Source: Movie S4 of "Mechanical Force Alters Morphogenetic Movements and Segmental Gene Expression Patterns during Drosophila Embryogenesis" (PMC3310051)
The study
The authors disturb living Drosophila embryos mechanically, by laser ablation of small groups of cells or by pulling with magnetic tweezers on injected 100 nm paramagnetic beads, and examine cell movements, nuclear morphology, myosin II and engrailed expression.

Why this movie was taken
It is one of three zoomed-in movies of nuclei at the blastoderm stage, after cellularization (a control and two force levels). This is the higher force: by the text, 1.5 A coil current for a 2.6 min pulse, with the electromagnet at the posterior side. Nuclei are labelled with H2B-EGFP (histone, marks chromatin; shown in grey). Single panel; the region is probably the posterior half of the dorsal side, with the magnet to the left, as in the related figure. The printed clock runs from 0.0 to 10.0 min over 20 frames, about 0.5 min apart. When the force is on is not marked. Scale bar probably 10 µm (as in the related figure; not stated for the movie).

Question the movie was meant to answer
Do the size, position or chromatin signal of blastoderm nuclei change when this force is applied, and if so, how do they behave over time?

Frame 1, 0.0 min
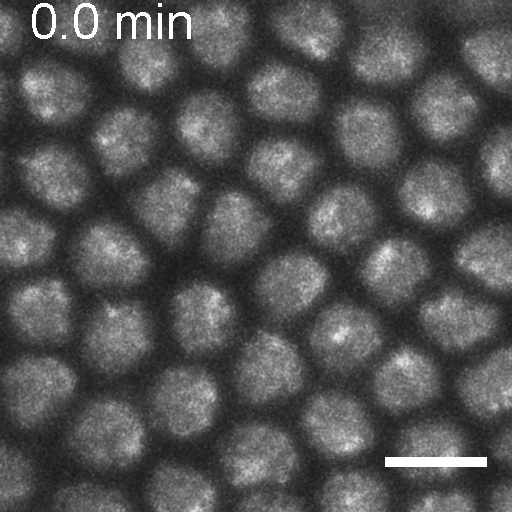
The blastoderm is a single sheet of newly walled-off cells around the yolk, each holding one nucleus, and H2B-EGFP reports the chromatin in it. During interphase of cycle 14, microtubules reaching down from apical centrosomes cage each nucleus and help keep it near the cell apex, while actomyosin and adhesion link neighbouring cells. Nuclear size depends on the envelope and lamina, on import, and on the balance of osmotic and cytoskeletal forces across the envelope. Pulling on the injected beads, which are unlabelled here, should load this network; the experiment asks whether the nuclei shift, deform, change volume or repack their chromatin.

At the start, the nuclei are in interphase: their chromatin is diffuse and fills rounded or slightly angular profiles, with no condensed chromosomes or division figures. They measure roughly 6–7 µm across if the bar is 10 µm, and dark cytoplasm separates them in a fairly regular array, as expected of one nucleus per cell. Several carry a brighter patch, probably compact heterochromatin such as the chromocentre, which in other work lies apically at this stage. The profiles show no shared stretch toward the presumed magnet side, so this frame gives no sign of strain, although whether force is already on is unknown.

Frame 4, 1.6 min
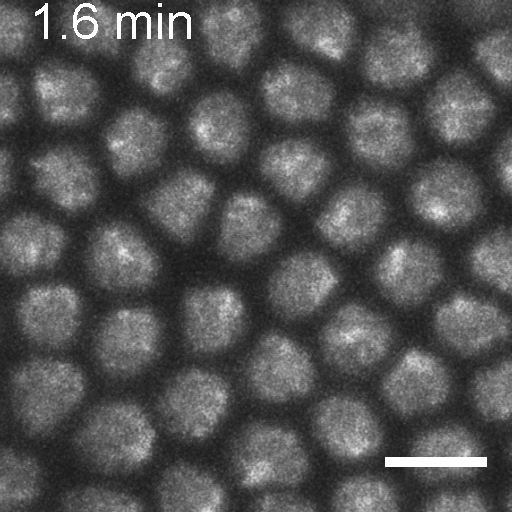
The sheet is moving as a linked unit. Nuclei across the field have shifted together by roughly 1.2 µm (if the bar is 10 µm), mostly in the last minute, while keeping the same neighbours and similar spacing. Each nucleus is thus travelling with its cell and neighbours, as expected if the microtubule cage and cell junctions remain intact.

The shift is away from the presumed magnet side, so it does not look like beads simply dragging the tissue toward the magnet. If that side is posterior, dorsal cells are moving anteriorly, as they do in other embryos when gastrulation begins. Passive yolk flow or drift of the whole embryo would look the same here.

The nuclei show no consistent swelling, shrinkage or shared elongation. Their chromatin stays diffuse, with bright patches persisting in many of the same nuclei, so the array has moved without clear nuclear deformation or chromatin compaction.

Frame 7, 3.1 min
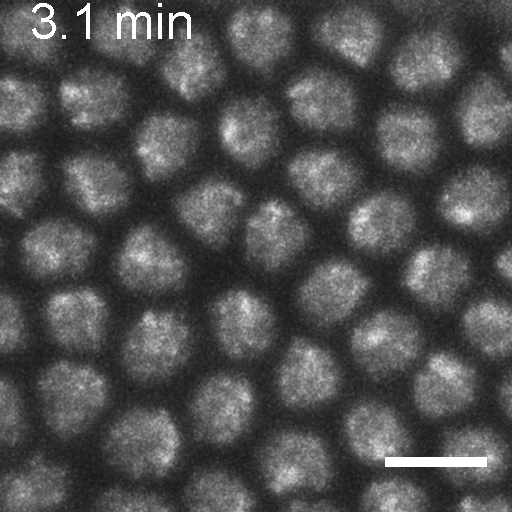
The blastoderm is now moving faster, still as one linked sheet and still away from the presumed magnet side. Nuclei have travelled about 2.6 µm since 1.6 min (if the bar is 10 µm), more than half of it in the last half minute, a rate near 3 µm/min. Nuclei at both ends of the field moved almost equally and kept their neighbours, so the tissue is being carried along with little local stretch or compression.

An anteriorly directed dorsal flow is known from gastrulating embryos, and the control movie drifts the same way, but at no more than about 1 µm/min. Ordinary flow therefore does not by itself explain this sudden speed. Loading of the injected beads, elastic recoil after release (a 2.6 min pulse starting at time zero would just have ended) and whole-embryo drift all remain possible, because the force timing is unmarked.

The nuclei show no shared elongation along the motion. Most profiles are 2–3% narrower than at 1.6 min, which could be the first sign of shrinkage or a small focal shift. Their bright chromatin patches persist, with slightly stronger local contrast, so faster transport has not visibly rearranged the chromatin.

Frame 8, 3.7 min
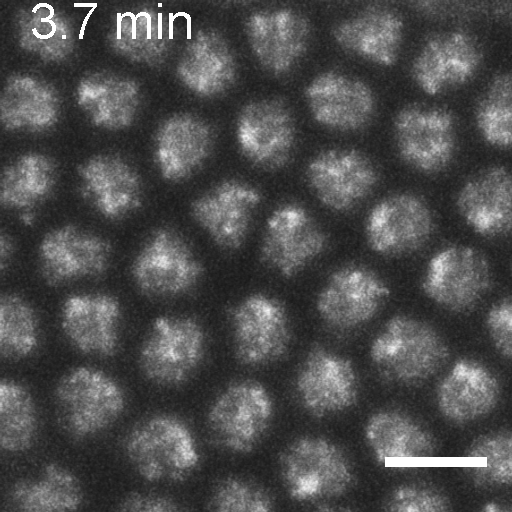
The sheet flows on away from the presumed magnet side and is still gaining speed: its nuclei advance another 1.6–2.2 µm (if the bar is 10 µm), at about 3.3 µm/min, and keep their neighbours. A simple elastic recoil should already be slowing, so this acceleration favours a drive that is still acting. Magnetic load or whole-embryo movement would fit; the control movie's slow drift makes normal gastrulation flow alone a poor match.

The displacement is now slightly uneven. Nuclei farthest along the path and toward one flank move a little farther and also sideways, so the sheet may be stretching by 1–2% or tilting on the curved embryo.

Most nuclei are now slightly narrower, by about 4% in this half minute, and more angular, with wider dark gaps and coarser chromatin texture, and one has a small pointed protrusion. Uneven microtubule or cortical forces could pull an envelope into such corners, and water loss could shrink the nucleus. However, some nuclei stay as large as before, and a focal shift could explain the smaller profiles. No shared elongation or clear condensation appears, so real shrinkage remains only a possibility.

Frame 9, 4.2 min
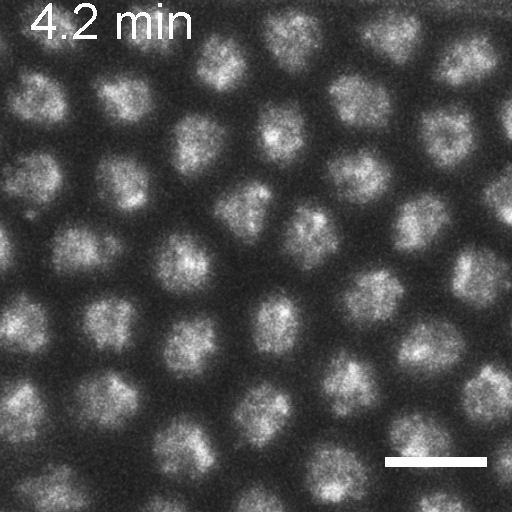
Nuclear profiles are now smaller across the whole field, typically 8% narrower than at 3.7 min and 5–13% in individual nuclei, including flank nuclei that had stayed large. Centre-to-centre spacing grows only about 2%, so the wider cytoplasmic gaps come mainly from smaller profiles rather than cells pulling apart. At the same time the H2B-EGFP signal in the nuclei rises by about a sixth. Narrower and brighter together fit chromatin being packed into less space, perhaps through water loss or compression by the cytoskeleton. Tissue sliding over the curved embryo, or a focal shift, could also bring narrower and brighter nuclear ends into the plane. No chromosomes condense.

The sheet still flows away from the presumed magnet side, by 1.2–2.3 µm (if the bar is 10 µm), at close to 4 µm/min, with neighbours kept. Nuclei ahead travel farther than those behind, so the sheet is stretching by about 2% along the motion and 1% across it, though tilt remains possible.

One nucleus now shows a dimmer lobe on its leading side, while the earlier pointed protrusion has gone, suggesting local, short-lived envelope distortion or movement out of focus.

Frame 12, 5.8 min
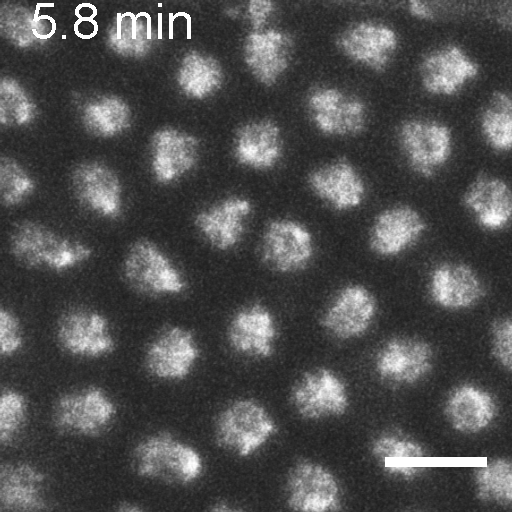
The sheet's forward flow has stopped and reversed. Nuclei stalled after 4.2 min, had begun to creep back by 5.2 min, and in the last half minute moved about 2.2 µm toward the presumed magnet side, keeping their neighbours, with roughly 1 µm of sideways drift over the interval. A reversal argues against a gastrulation flow. The fast outward phase lasted from about 2.6 to 4.2 min and the return starts near 5.2 min, so load and release about one 2.6 min pulse apart is a possible guess, though movement away from the presumed magnet is then unexplained. Whole-embryo movement also fits, and force timing is unmarked.

Nuclei have narrowed by roughly another 10%, and their H2B-EGFP signal has brightened by about a fifth, while its patchiness relative to the mean has fallen back to about the starting level. Smaller, brighter and more even favours real shrinkage with denser chromatin throughout, perhaps from water loss, though a focus change could contribute and no mitotic chromosomes form. Chromatin patches also shifted position in some nuclei during the narrowing.

The earlier lobed nucleus has drawn out into a bright-tipped tail, and its neighbour has become teardrop-shaped, both tapering away from the magnet side. The tapers developed during the stall and persisted, so these are lasting deformations, probably from local cytoskeletal pulling or squeezing. Most other nuclei share no such elongation.

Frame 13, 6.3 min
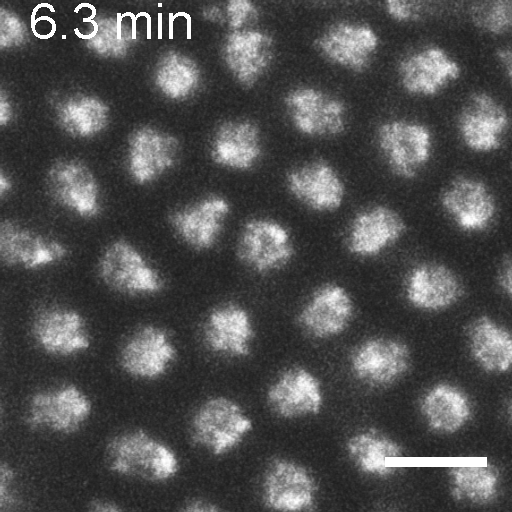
The sheet keeps returning toward the presumed magnet side, its nuclei moving another 2.0–2.5 µm (if the bar is 10 µm) and keeping the same neighbours. That is at least as fast as the previous half minute, so the return is not yet relaxing as a decaying elastic recoil should. A sustained pull or whole-embryo movement fits better, though the force timing remains unknown. Sideways drift has nearly stopped. Nuclei nearer the magnet side travel only a few tenths of a micrometre farther than those behind, about 1% stretch at most.

Nuclear narrowing has paused: a few profiles look slightly broader, but within frame-to-frame variation, and the H2B-EGFP signal stays bright without condensing into chromosomes. The shrunken state thus persists through rapid transport.

The tailed and teardrop nuclei keep their tapers, now pointing backward along the motion. Their shapes formed before this return, so drag from the present motion did not make them; a local cytoskeletal constraint remains more likely.

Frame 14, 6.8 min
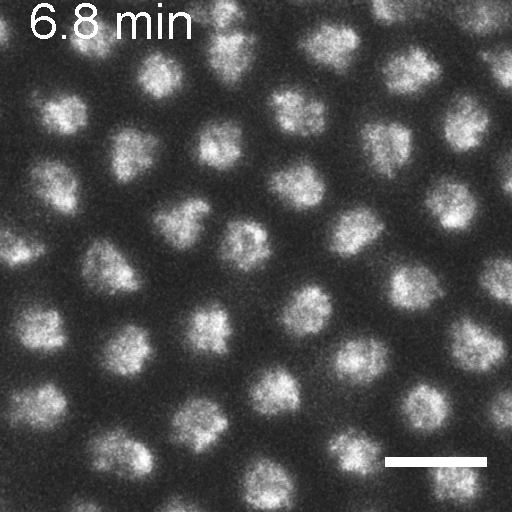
The sheet is still returning toward the presumed magnet side, but a little more slowly. Its nuclei travel about 1.6–2.1 µm (if the bar is 10 µm), down from 2.0–2.5, and keep their neighbours. One slower step could be the start of relaxation or a weakening drive, so it does not yet restore elastic recoil as the likely cause.

The small differences in movement are informative. Nuclei along one flank advance about 0.3–0.4 µm farther than those on the other, while nuclei at the leading and trailing ends drift slightly in opposite sideways directions. Together these fit a turn of about half a degree as a near-rigid patch, with little strain between cells. That favours whole-embryo or large-scale tissue movement, though a distant magnetic pull could also drive it.

The nuclei neither recover nor shrink further: their reduced size, raised H2B-EGFP signal and individual outlines largely persist. The teardrop nucleus keeps its taper, again suggesting that its deformation is not set by the speed of transport.

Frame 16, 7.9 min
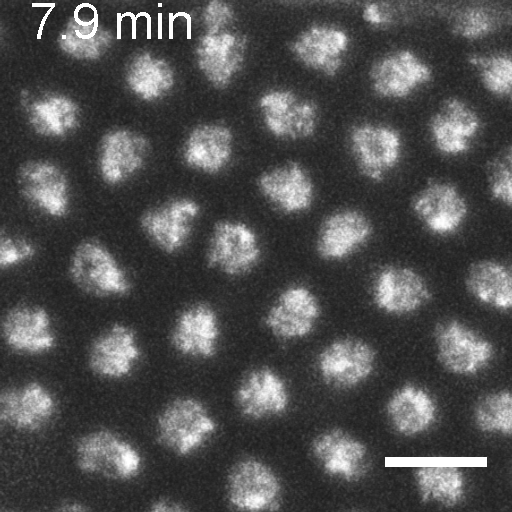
The sheet's return toward the presumed magnet side has nearly ended. Its nuclei move only about 0.6–0.8 µm in the first half minute and 0.4–0.6 µm in the second, against 1.6–2.1 µm in the step before, all with the same neighbours. The return had run at about 4 µm/min for three half-minute steps and then dropped threefold in one, which is not the smooth decay of a single elastic recoil. A drive that switched off near 6.8 min, followed by slow viscoelastic settling, fits better; whole-embryo resettling would look similar. The steps sum to the whole 7–8 µm forward excursion, but a sideways offset of about 2 µm remains.

One flank again travels about 0.4 µm farther, and sideways drift differs slightly between the ends, so the patch keeps turning by under half a degree with little internal strain.

The nuclei do not follow this recovery. They stay small, bright and uncondensed, and the teardrop persists. Position along the path is therefore reversible while nuclear size is not, which suggests that shrinkage, if real, depends on something slower, such as water balance or cytoskeletal state.

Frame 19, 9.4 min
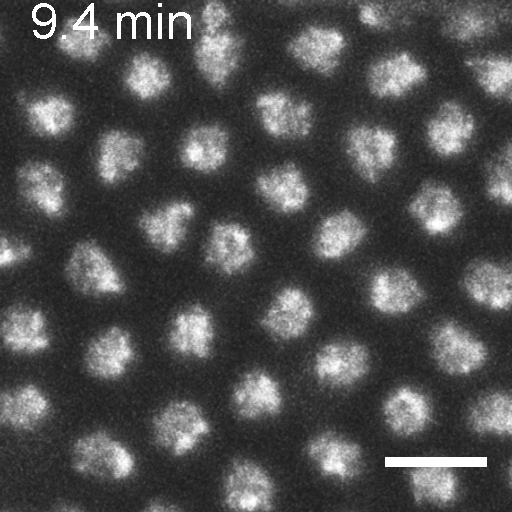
The sheet has almost come to rest. Its nuclei creep only about 0.2–0.6 µm further toward the presumed magnet side over 1.5 min (if the bar is 10 µm), roughly 0.15 µm per half minute against 0.4–0.6 µm in the step before. This long slow tail is what a viscoelastic tissue or a resettling embryo would show. No new directed flow replaces it, so gastrulation movement is still not carrying this region. One flank again creeps slightly farther, by about 0.2 µm, leaving a trace of the earlier turn without local strain.

The nuclei do not recover as the tissue settles. They remain small, bright and uncondensed, and individual outlines, including the teardrop, are nearly unchanged. The chromatin pattern inside them also hardly changes, less than over a similar time at the start, so nuclear and chromatin fluctuations may be damped. Because the tissue is nearly stationary and back along its path, though about 2 µm to one side, ongoing transport is a less likely explanation for their size. Lasting water loss or cytoskeletal compression is plausible, but a retained focal shift remains possible. Nuclei in the control movie also narrow, but over some 10 min and while crowding together.

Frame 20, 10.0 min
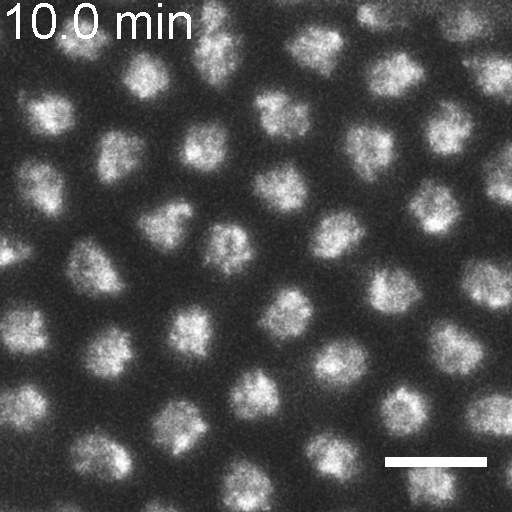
The sheet has practically settled. Nuclei farthest from the presumed magnet side creep about 0.2 µm toward it (if the bar is 10 µm), while those nearest it barely move. The difference, under 1% shortening, is too close to measurement error to call compression.

The nuclei show no recovery: profiles stay small, the teardrop keeps its taper, and bright H2B-EGFP patches sit in the same places without condensing into chromosomes. Chromatin arrangement is thus stable over this half minute.

The small state has now lasted more than 4 min since 5.8 min, longer than a single 2.6 min pulse. Whenever that pulse began, at least part of this state existed without force. If the shrinkage is real, it is not simply elastic squeezing that ends with the load; altered water balance or a remodelled cytoskeletal cage is a plausible guess. In the lower-force movie, nuclei narrow by about 9% between 3 and 5 min and regain their width by about 10 min, so lasting narrowing is seen here only at the higher force. That supports a link to force, but with one embryo per level a persistent shift in imaging depth is not excluded.

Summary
The early Drosophila blastoderm is a linked sheet of cells. Junctions and actomyosin couple the cells, while a microtubule basket surrounds each interphase nucleus and is needed for its elongation and deformation (PMC12697561). From 0 to 4.2 min the sheet moved away from the presumed magnet side, slowly at first and then, from 2.6 min, at 3–4 µm/min, for roughly 7–8 µm (if the bar is 10 µm). It stalled, was reversing by 5.2 min, returned at about 4 µm/min until 6.8 min, slowed abruptly and was nearly still by 10.0 min. First and last frames agree along this axis to within about 1 µm for most nuclei, but leave a 1.5–3 µm sideways offset and a turn of about 1.5°. Neighbours stayed together throughout.

Nuclear profiles changed on a different course. They began to narrow by 3.1 min, became angular and briefly coarser in texture around 3.7 min, narrowed until about 5.8 min, then stayed about a quarter narrower than at the start (about 6.2 to 4.6 µm). Their H2B-EGFP signal rose by more than half, while patchiness relative to the mean returned to its starting level. Two neighbouring nuclei tapered, and the one that stayed in view kept its shape. No mitotic chromosomes formed.

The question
Largely yes for change, only partly for cause. Position changes and recovers along the path (0.0, 4.2, 7.9 and 10.0 min). Profile size falls and chromatin signal rises, mostly between 3.1 and 5.8 min, and neither recovers by 10.0 min, beyond the length of one pulse. The companion movies help. The control drifts the same way at no more than about 1 µm/min and does not return; its nuclei narrow more slowly while crowding together. In the lower-force movie the sheet moves about 20 µm without returning, and nuclei narrow by about 9% and then recover. Persistent narrowing after a fast transient is thus seen only at the higher force, but each level is one embryo and pulse timing is unmarked. Background stays nearly constant, so the brightening is not a background effect. One optical plane still cannot prove volume loss: apical-basal elongation or a depth shift also narrows profiles. In the lower-force movie a bright line fades as nuclei narrow and reappears as they recover, so the plane relative to the tissue probably does change there.

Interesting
1. Cell spacing was about 3% wider at 4.2 min and remained 2–3% wider at the end, although the sheet returned with the same neighbours. This could be residual tissue strain, or tilt and focus on a curved embryo. Confidence is low to moderate. Imaging membranes in 3D before and after a timed pulse would separate these.

2. Two adjacent nuclei tapered in the same direction by 5.8 min, and the teardrop outlasted the motion. A local microtubule or actomyosin constraint is my guess. I am confident of the shape, not the cause. Imaging beads, microtubules, myosin and lamin together, then disrupting microtubules, would test it.

3. Chromatin patterns drifted slowly at first, shifted in about a third of tracked nuclei during narrowing, and were then almost frozen from 5.8 to 10.0 min, whereas patterns in the control and lower-force movies kept changing. Compacted chromatin, a stiffened envelope or reduced cell activity could do this; a brighter signal may exaggerate it. Confidence is moderate. Tracking a tagged locus in 3D, with and without force, and checking whether the embryo later develops, would test this.

